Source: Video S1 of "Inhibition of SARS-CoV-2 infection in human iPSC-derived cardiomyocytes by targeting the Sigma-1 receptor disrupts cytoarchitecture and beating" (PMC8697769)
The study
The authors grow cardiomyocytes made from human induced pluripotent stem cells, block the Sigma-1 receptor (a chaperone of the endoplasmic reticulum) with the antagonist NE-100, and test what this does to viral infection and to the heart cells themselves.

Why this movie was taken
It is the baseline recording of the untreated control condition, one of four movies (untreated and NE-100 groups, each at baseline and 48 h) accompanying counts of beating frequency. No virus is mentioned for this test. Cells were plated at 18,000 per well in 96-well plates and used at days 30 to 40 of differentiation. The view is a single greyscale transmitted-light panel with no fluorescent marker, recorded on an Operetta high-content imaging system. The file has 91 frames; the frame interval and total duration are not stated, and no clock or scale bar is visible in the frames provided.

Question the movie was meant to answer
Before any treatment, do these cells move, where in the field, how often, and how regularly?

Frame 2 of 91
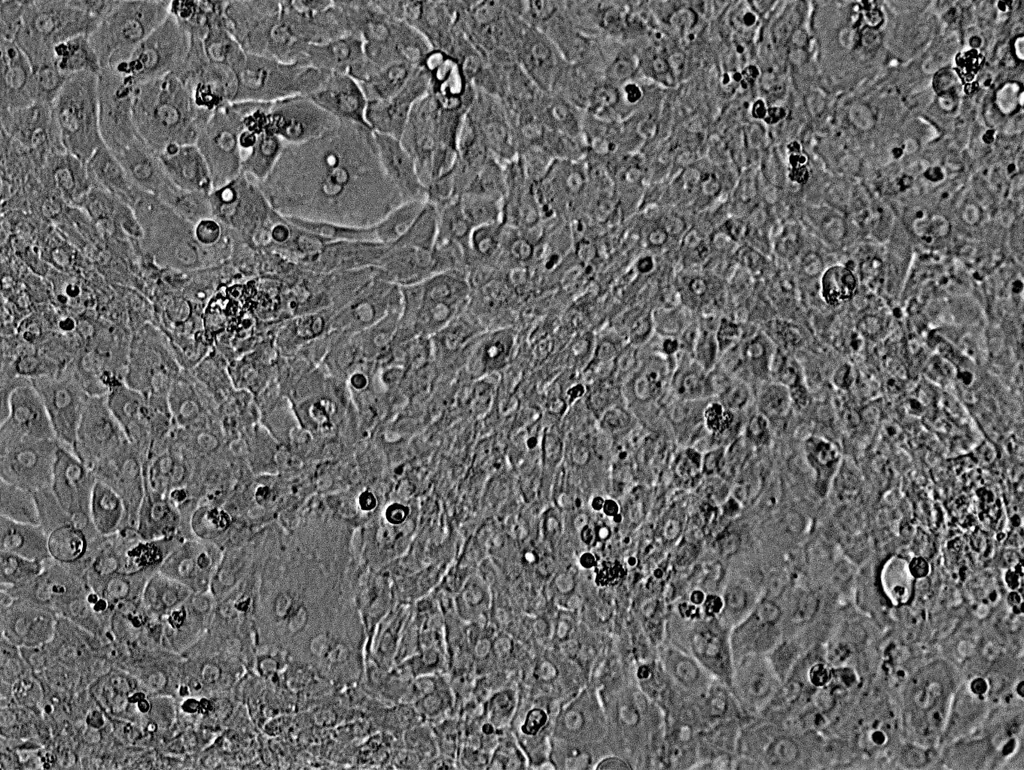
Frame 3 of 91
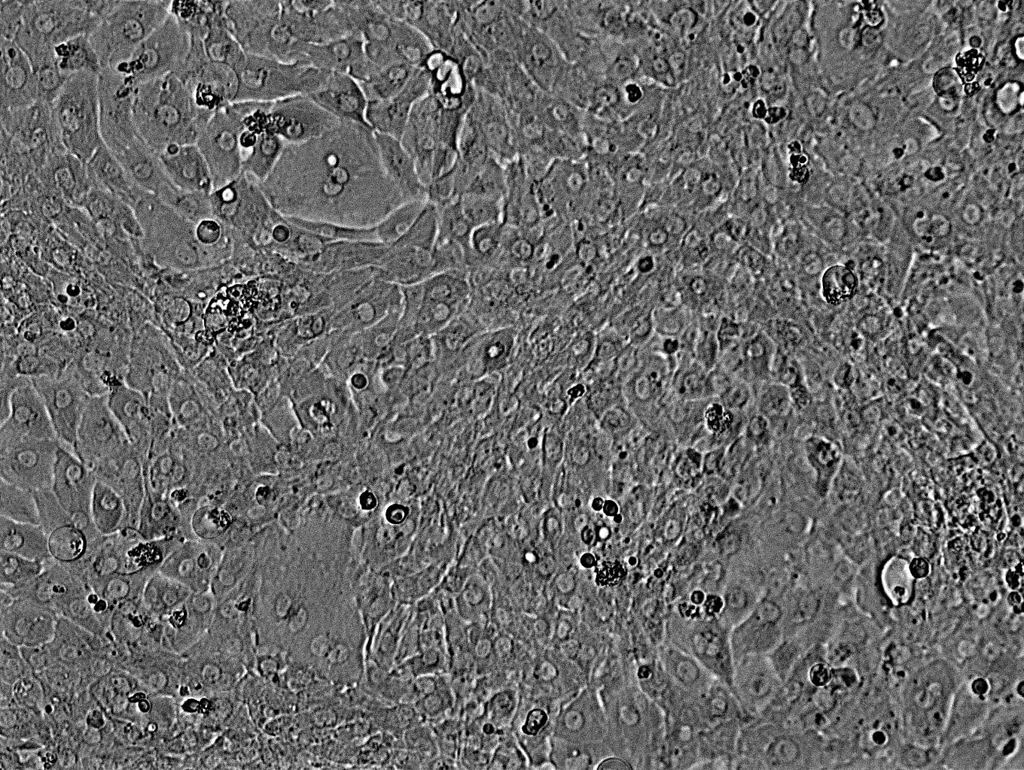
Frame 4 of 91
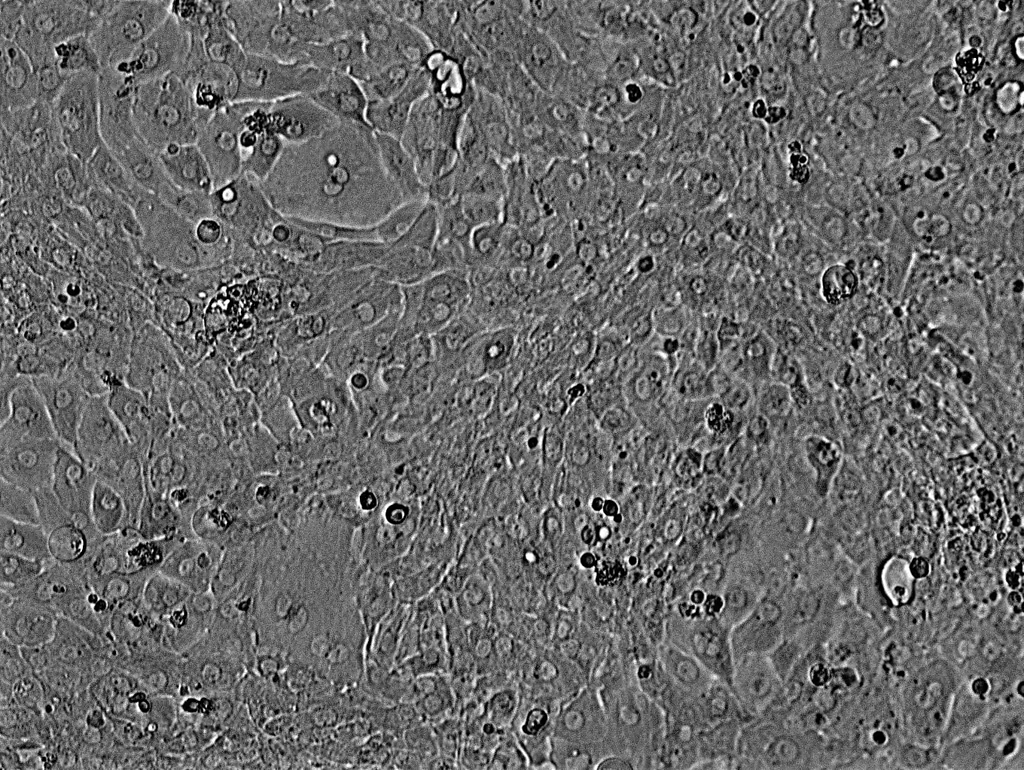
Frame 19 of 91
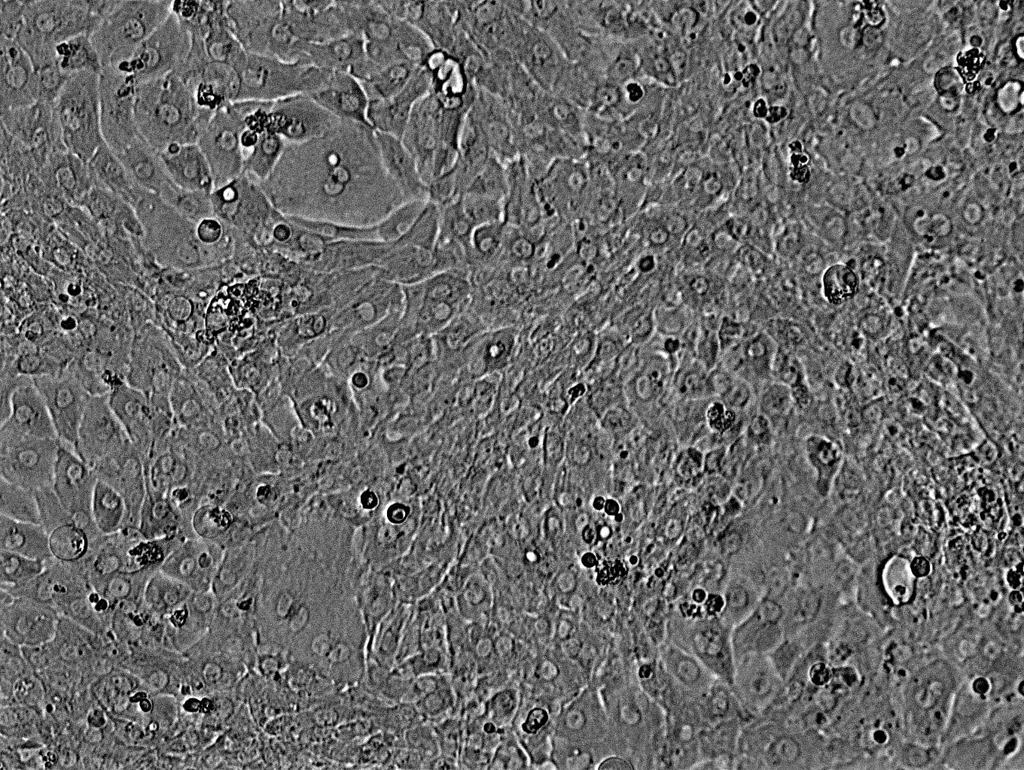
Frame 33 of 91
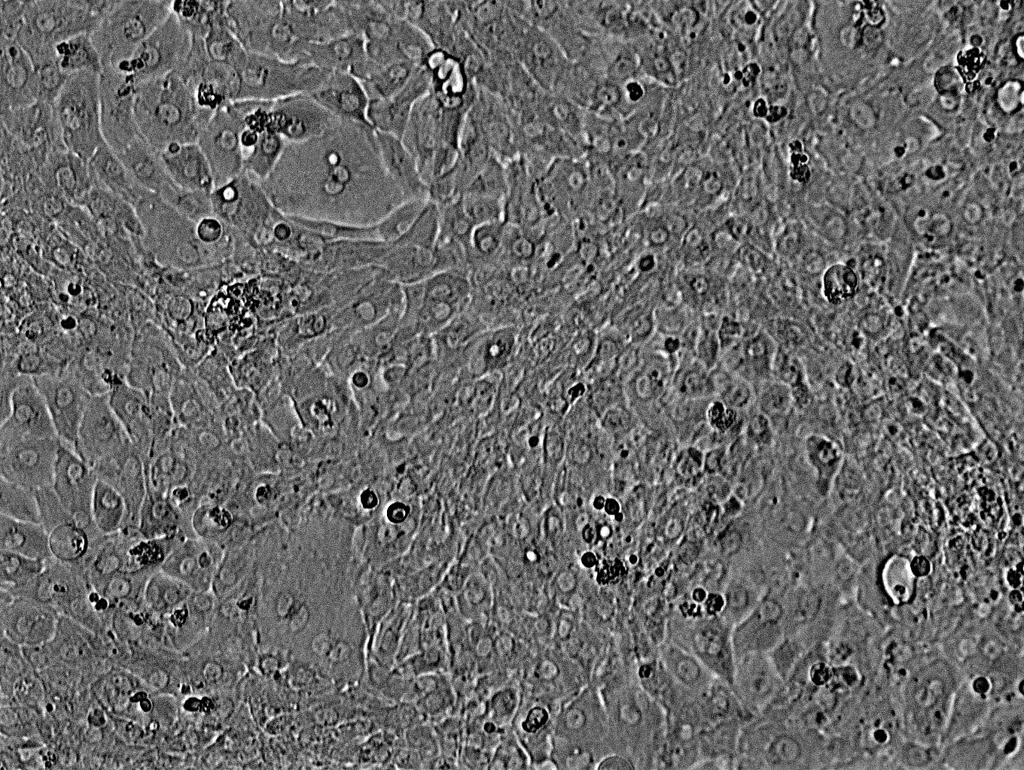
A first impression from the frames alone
The rhythm probably slows steadily during this untreated baseline recording. Seen: the runs of full beats lengthen, from three beats (15-21) to five (32-44) to an unbroken series (60-90). Using the events listed in the notes, the mean spacing is about 2.6 frames from 2 to 15, 2.8 from 15 to 32, 2.9 from 32 to 55 and 3.0 from 60 to 90. Inference: as the period approaches three frames, every third exposure stays near peak contraction for longer, so longer runs are what gradual slowing would produce. The runs start with early-contraction-like frames and fade through relaxation-like ones, which fits a period just under three frames. Cooling or pH change on the microscope stage, or a wandering pacemaker, could slow such cells. The notes call the rhythm only fairly regular and do not propose a trend. A drift within a baseline matters because beat rate is the readout of the drug test. Weak points: the earliest events are faint, and another alias of the true rate could reverse the trend.

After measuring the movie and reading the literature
Steady slowing of heart-cell beating is not shown
The film takes fewer than three pictures per heartbeat, which makes small changes in beat timing look large; the beat may be about 3% slower in the last third than just before, but a steady slowing from start to end is not shown.

What could not be settled comes first: the film has no timestamps, stage temperature or fast recording, so the true beat rate, and any cause of slowing, are untested. Everything about period assumes a beat just under three frames.

The runs that the first reader saw are real. Twenty full and five partial contraction frames form runs at 15-21, 32-44 and 60-90. A contraction is visible for only about 0.6-0.7 of a frame interval (fitted), so the camera acts as a strobe. Run length then magnifies small changes in period.

A steady slowing from 2.6 to 3.0 frames is not shown. The early beats it starts from are absent: nine of nine frames from 3 to 11 are silent, and frames 1-2 mainly carry start-up drift. If the sheet was beating, a regular period of about 2.95 hides those beats best, while 2.6-2.85 should have shown a full contraction. The fastest intervals are in the middle, two of about 2.5 frames between 52 and 57. Over frames 3-90 a linear trend adds at most 0.9 log units, inside the range for simulated constant rates, and simulated 0.4-frame slowing gave 2.1-6.3.

Several measurements speak for some slowing. With the silent start removed, the best slope is +0.2 to +0.35 frame, gain 1.25-1.5; this is not significant, but the test there is weak and 0.4 is allowed. The last 11 intervals average about 2.955 frames against 2.87 before frame 57, a 3% step at a cut chosen after seeing the data. Growing runs are rarer under constant rate with independent jitter than under slowing. And S3, the untreated film at 48 h, lengthens beyond all 12 constant-rate simulations, although it is very irregular. S2 shows no trend, and S4 has too few beats.

I therefore favour small correlated wander, or one step after an early pair of beats, over steady slowing, at about 0.72 to 0.25. Correlated beat intervals are known in well-sampled untreated hiPSC cardiomyocytes (PMC6403385), and cooling slows them (PMC10098744). The reversed alias, in which the trend would be speeding up, fits worse but rests on one waveform model.

The paper counts beats by eye for 60 s on another microscope, and Fig. 4E shows only means at 24 and 48 h, so its drug comparison does not rest on this film. These films cannot be used to judge regularity by eye. A 30 frame-per-second recording with logged temperature would settle it.

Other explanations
1. Steady slowing over the whole film, 2.6 to 3.0 frames: needs visible beats in frames 3-11 that are absent. About 0.04, unless the sheet was not beating then.
2. Weak steady slowing (below about 0.28 frame over the film), or slowing from frame 12 after a quiet start: allowed by frames 12-90, supported by the longest last segment and by S3; not significant here (gain 1.25-1.5). About 0.21.
3. One step to a steadier, about 3% longer period after the early pair: fits well (2.87 to 2.955), but cut chosen after the fact. Included in the best explanation.
4. Reversed alias (about 1.54 frames, where the same trend would mean speeding up): 178.3 against 187.3. The small residue follows the full beat and does not precede it in 19 of 19, though codec ghosting could do this. 
5. Fast alias (about 0.74 frame): 174.9 against 185.6, coarse grid only. 
6. Uneven frame timing: no timestamps, cannot be tested. 
7. Cooling or pH: no stage record, cannot be tested.

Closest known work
Nearest: PMC6403385 (opened, passages): 30-min baseline electrode recordings of hiPSC-CM aggregates show long-range correlated beat intervals. Same: untreated intervals wander. Different: well sampled, aggregates, no three-frame strobe. 
PMC10098744 (opened): beat frequency falls on cooling; temperature was set deliberately. 
PMC6773847 (opened): beat-rate variability measures in a drug study. 
PMC3984432 (opened): video beating analysis at 30-50 frames per second. 
PMC5106508 (abstract only): fractal intervals. 
Left as new: nothing established; only a possible 3% step in one film.

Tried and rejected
Local-median trace: false event at frame 89, removed by template projection. Linear trends from frames 3 and 12. Other aliases. Run-length simulations. Two-segment fits at 52, 57, 60. Tile map for propagation: no clear wave order. Bootstrap in a check did not print; repeated in checks. My first draft said no companion slows; the S3 null simulation went against that, and it is corrected here.

